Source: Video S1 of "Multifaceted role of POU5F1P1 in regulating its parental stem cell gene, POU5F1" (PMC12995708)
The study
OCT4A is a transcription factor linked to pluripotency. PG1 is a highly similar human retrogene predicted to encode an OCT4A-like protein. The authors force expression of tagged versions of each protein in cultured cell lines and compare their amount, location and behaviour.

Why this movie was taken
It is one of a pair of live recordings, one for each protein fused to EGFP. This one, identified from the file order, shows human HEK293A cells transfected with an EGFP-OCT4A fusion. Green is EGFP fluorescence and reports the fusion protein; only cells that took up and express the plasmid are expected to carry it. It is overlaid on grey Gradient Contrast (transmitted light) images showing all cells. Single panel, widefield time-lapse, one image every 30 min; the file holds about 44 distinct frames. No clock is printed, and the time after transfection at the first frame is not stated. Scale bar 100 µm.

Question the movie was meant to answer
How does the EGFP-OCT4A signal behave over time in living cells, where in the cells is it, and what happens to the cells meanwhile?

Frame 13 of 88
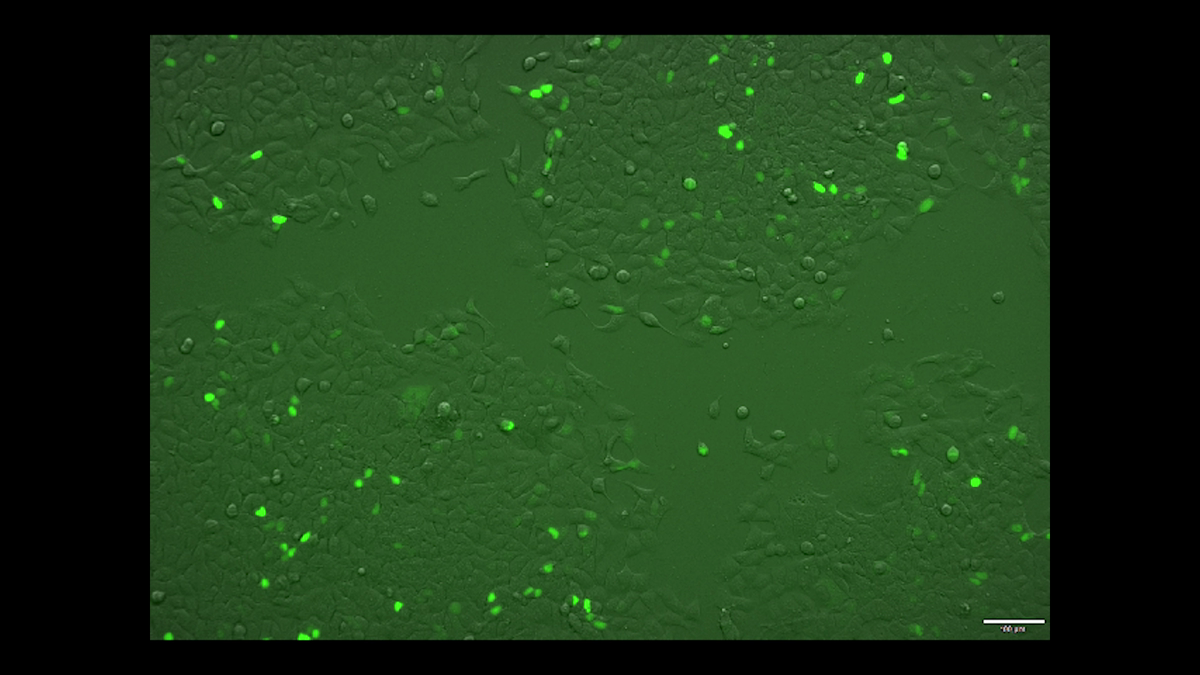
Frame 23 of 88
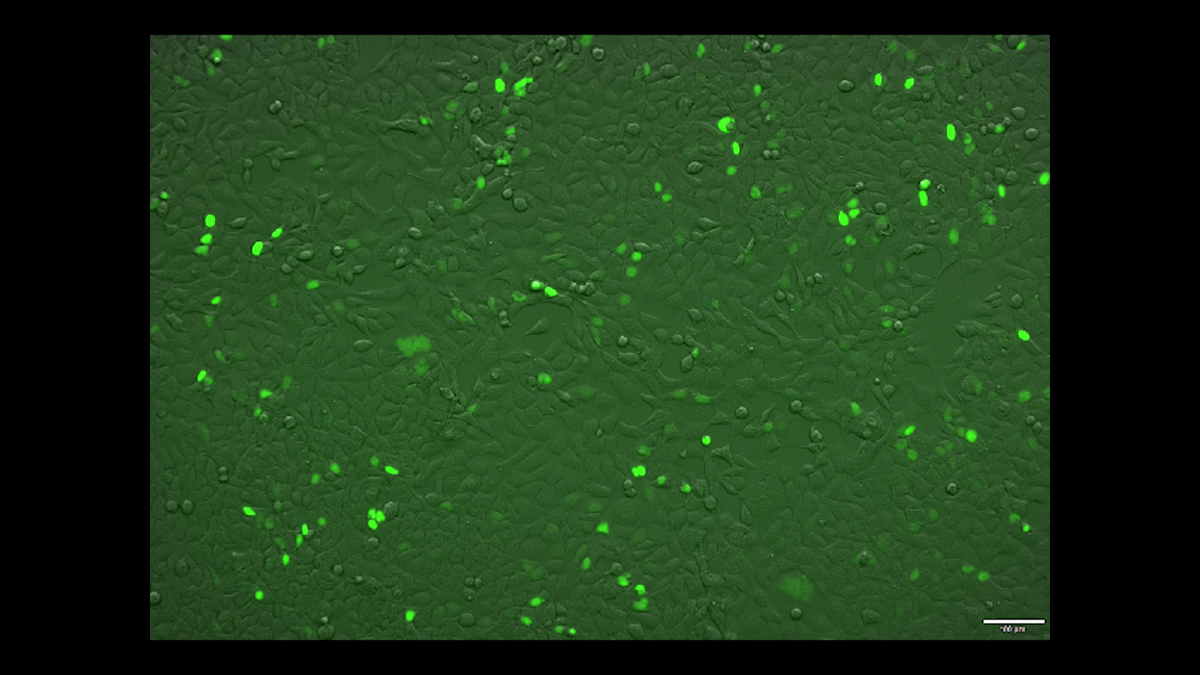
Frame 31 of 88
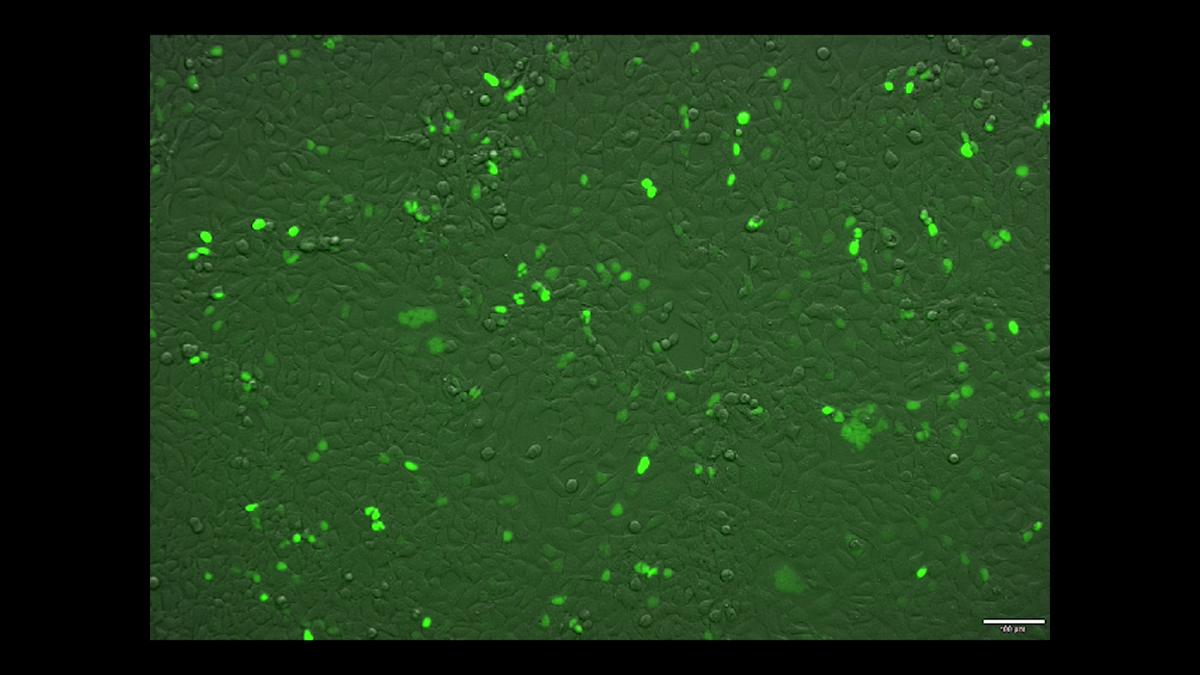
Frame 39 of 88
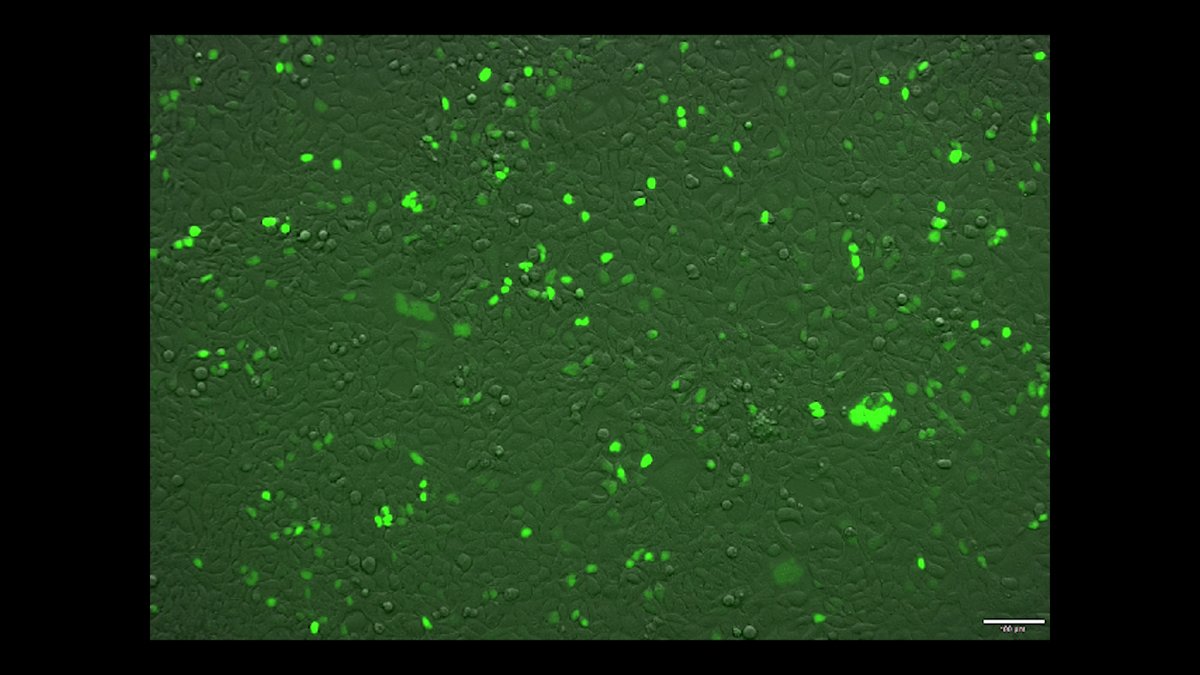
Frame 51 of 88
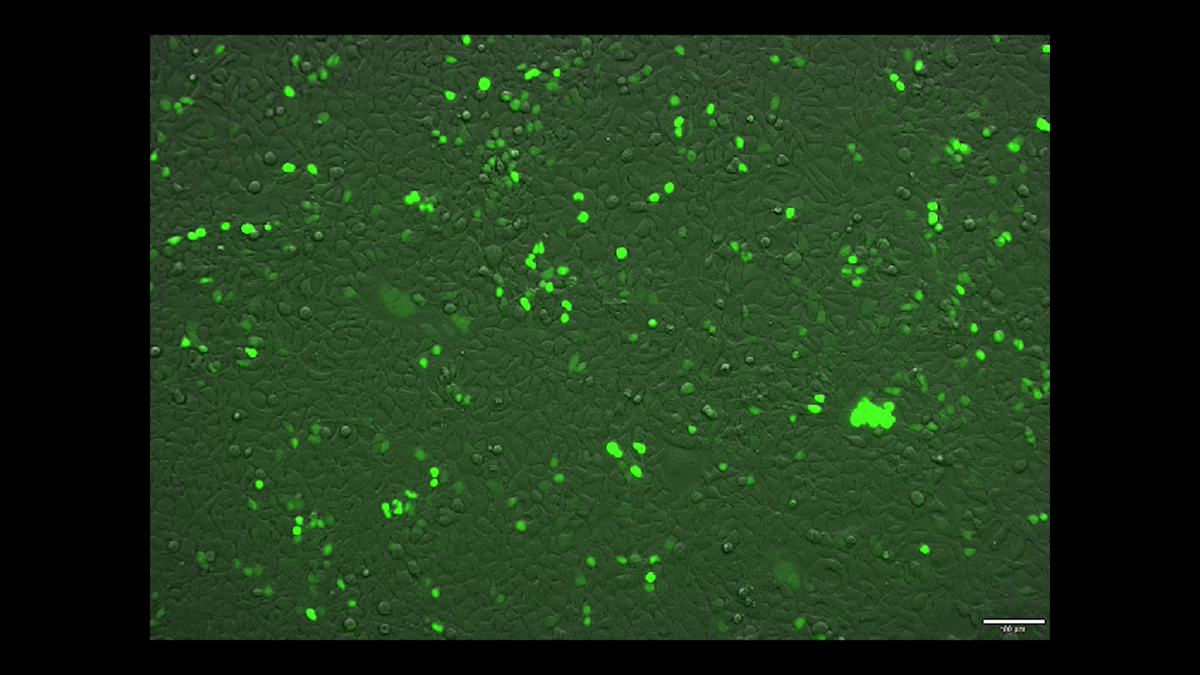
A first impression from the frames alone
A signal-free giant at the gap margin rounds and respreads, then a giant at the same place fills with EGFP-OCT4A within about 2 h. Seen: a large curved cell lies at the gap margin (frame 18), a sphere about 45 µm across takes its place (frame 20), and it flattens again. Weak lobed signal appears there around frames 28-31 and approaches saturation by frames 35-39, while most ordinary carriers brighten more gradually. Known: transfected plasmid can become expressible after the nuclear envelope breaks down and re-forms. Inference: a failed mitosis may have given many nuclei or micronuclei simultaneous access to a large cytoplasmic plasmid store, so expression starts as a burst. Fusion with a carrier, or a carrier moving under the giant, would also fit. Continuity between the sphere and the lit giant is likely but not tracked without a break.

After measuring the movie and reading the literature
A giant cell lights up after rounding
In one case, a very large unlit human cell rounded up and seemed to respread, and 1.5-2 hours after the rounded stage two large areas at that spot began to glow and merged into one bright mass, which fits the known rule that transfected DNA usually starts working after cell division but does not prove it here.

What cannot be tested comes first. There is no DNA, membrane or plasmid marker, so mitosis, its failure and plasmid entry remain inferences, and the rounded giant is not tracked into the lit one without a break. The full series is one case: 1 of 3 giants that light up here, and none in the EGFP-PG1 movie.

What is seen is real. A flat granular giant without signal sat at the gap margin from f1. It retracted at f17, was a 47 µm sphere at f19, a lobed tethered body at f21 and a respread body at f23. Sphere and lobed body carried no measurable EGFP. A faint patch appeared at f25, 1.5 h after the sphere, and clear signal at f27. The first reader missed that it begins as two bodies, a 40 µm disc and a patchy ring in a raised cell, with an edge between them; they are joined by f31. By f39 over a quarter of the region is clipped. Later it shows many bright lobes, suggesting many nuclei.

The rise is not exceptional per unit area: 22 of 298 ordinary tracks rise by at least 100 units in 2 h, against 121 here. The unusual part is the lit area, about ten times an ordinary nucleus. The other two giants stay dim, and one lit with no rounding for at least 2.5 h before. A special burst is therefore not supported.

A nearby bright carrier did not supply the protein: the gain per half hour exceeds what the brightest neighbour held, and it remains. Two cells joining, or a different cell moving in, are not excluded.

I tested the post-mitotic account on ordinary cells. New onsets come in same-frame neighbouring pairs more than chance predicts (6 of 45 against 0.7), as sisters would, though clustering could contribute. Rounding 1.5-2 h before onset is only weakly raised (8 and 7 of 45 against about 10-12%), so the direct test is inconclusive. Lobed refractile shapes also occur in a giant that blebs.

The nearest opened paper shows plasmid expression only after mitosis, median 150 min (PMC8776997); HEK and CHO cells behave alike (PMC11969153). The delay here, at most 2-2.5 h, is at the fast end. Giants with failed mitosis are known (abstracts). What remains is one plausible, unproven case of a known kind. The source paper reports only population curves. Labelled plasmid and a histone marker every few minutes would decide it.

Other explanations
1. Two cells (two giants, or sisters of one division) lit in parallel, then overlapped or fused; about 0.3. For: two bodies with an edge between at f27-f29, joined at f31; same-frame pairs exceed chance in ordinary cells (6 of 45), as expected for sisters. Against: for unrelated cells same-frame onset is a coincidence. Seen: two bodies. Untested: whether they shared cytoplasm.
2. The lit giant is a different cell that moved in; about 0.2. For: 30 min sampling, a closing gap, floating ~45 µm balls in both movies. Against: the f23 vacuolated body lies close to the f21 lobed one, and the raised cell stays near there to f29.
3. Fusion with a bright carrier that delivered its protein; under 0.05. Summed giant signal grows about 22,000-30,000 per 30 min over f27-f37; the brightest neighbour holds 10,265, 12,231 and 12,691 at f25, f27 and f29 and remains. Fusion with a cell carrying unexpressed plasmid is not excluded.
4. Imaging artefact; under 0.02. Shifts between f17 and f41 at most about 2 px; neighbours stay stable.

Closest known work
NEAREST, opened: PMC8776997: plasmid expression only after mitosis in 594 of 594 expressing HeLa cells, 2-5 h after segregation (median 150 min), with entry at envelope reformation. Same: onset after a rounded stage, similar delay. Different: DNA and plasmid labelled; no giant or failed mitosis in the passages read. Left as new: one possible case in a giant, unproven.
Opened by search terms: PMC11969153: labelled plasmid in CHO and HEK; dispersal at division, expression in both daughters; no giant case in the passages returned.
Abstract only: PMC9957731: giant cancer cells with multipolar endomitosis, nuclear fragmentation and micronuclei; no transfection onset. PMC8322210: PRL3-induced giants from incomplete cytokinesis co-express SOX2 and OCT4; not forced OCT4A.

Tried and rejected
Carrier fusion as source of the protein: rejected by neighbour sums. Exceptional rate: rejected by track distribution; the first linker could swap cells, so it was redone with unambiguous links. Full-frame shifts returned zero, so were redone on an inner crop. Rounding before ordinary onset: tested, weak and inconclusive (a first run, a check, returned nothing). Paired onset: above chance, 6 of 45, but not specific to mitosis. Automatic lobe counts failed on the saturated cluster (2-5 found), so no nuclear count is claimed. Lit ball in the PG1 movie and a ball at f41-f45 in the main movie rejected as floaters. A check output was cut, so the PG1 movie was measured again.

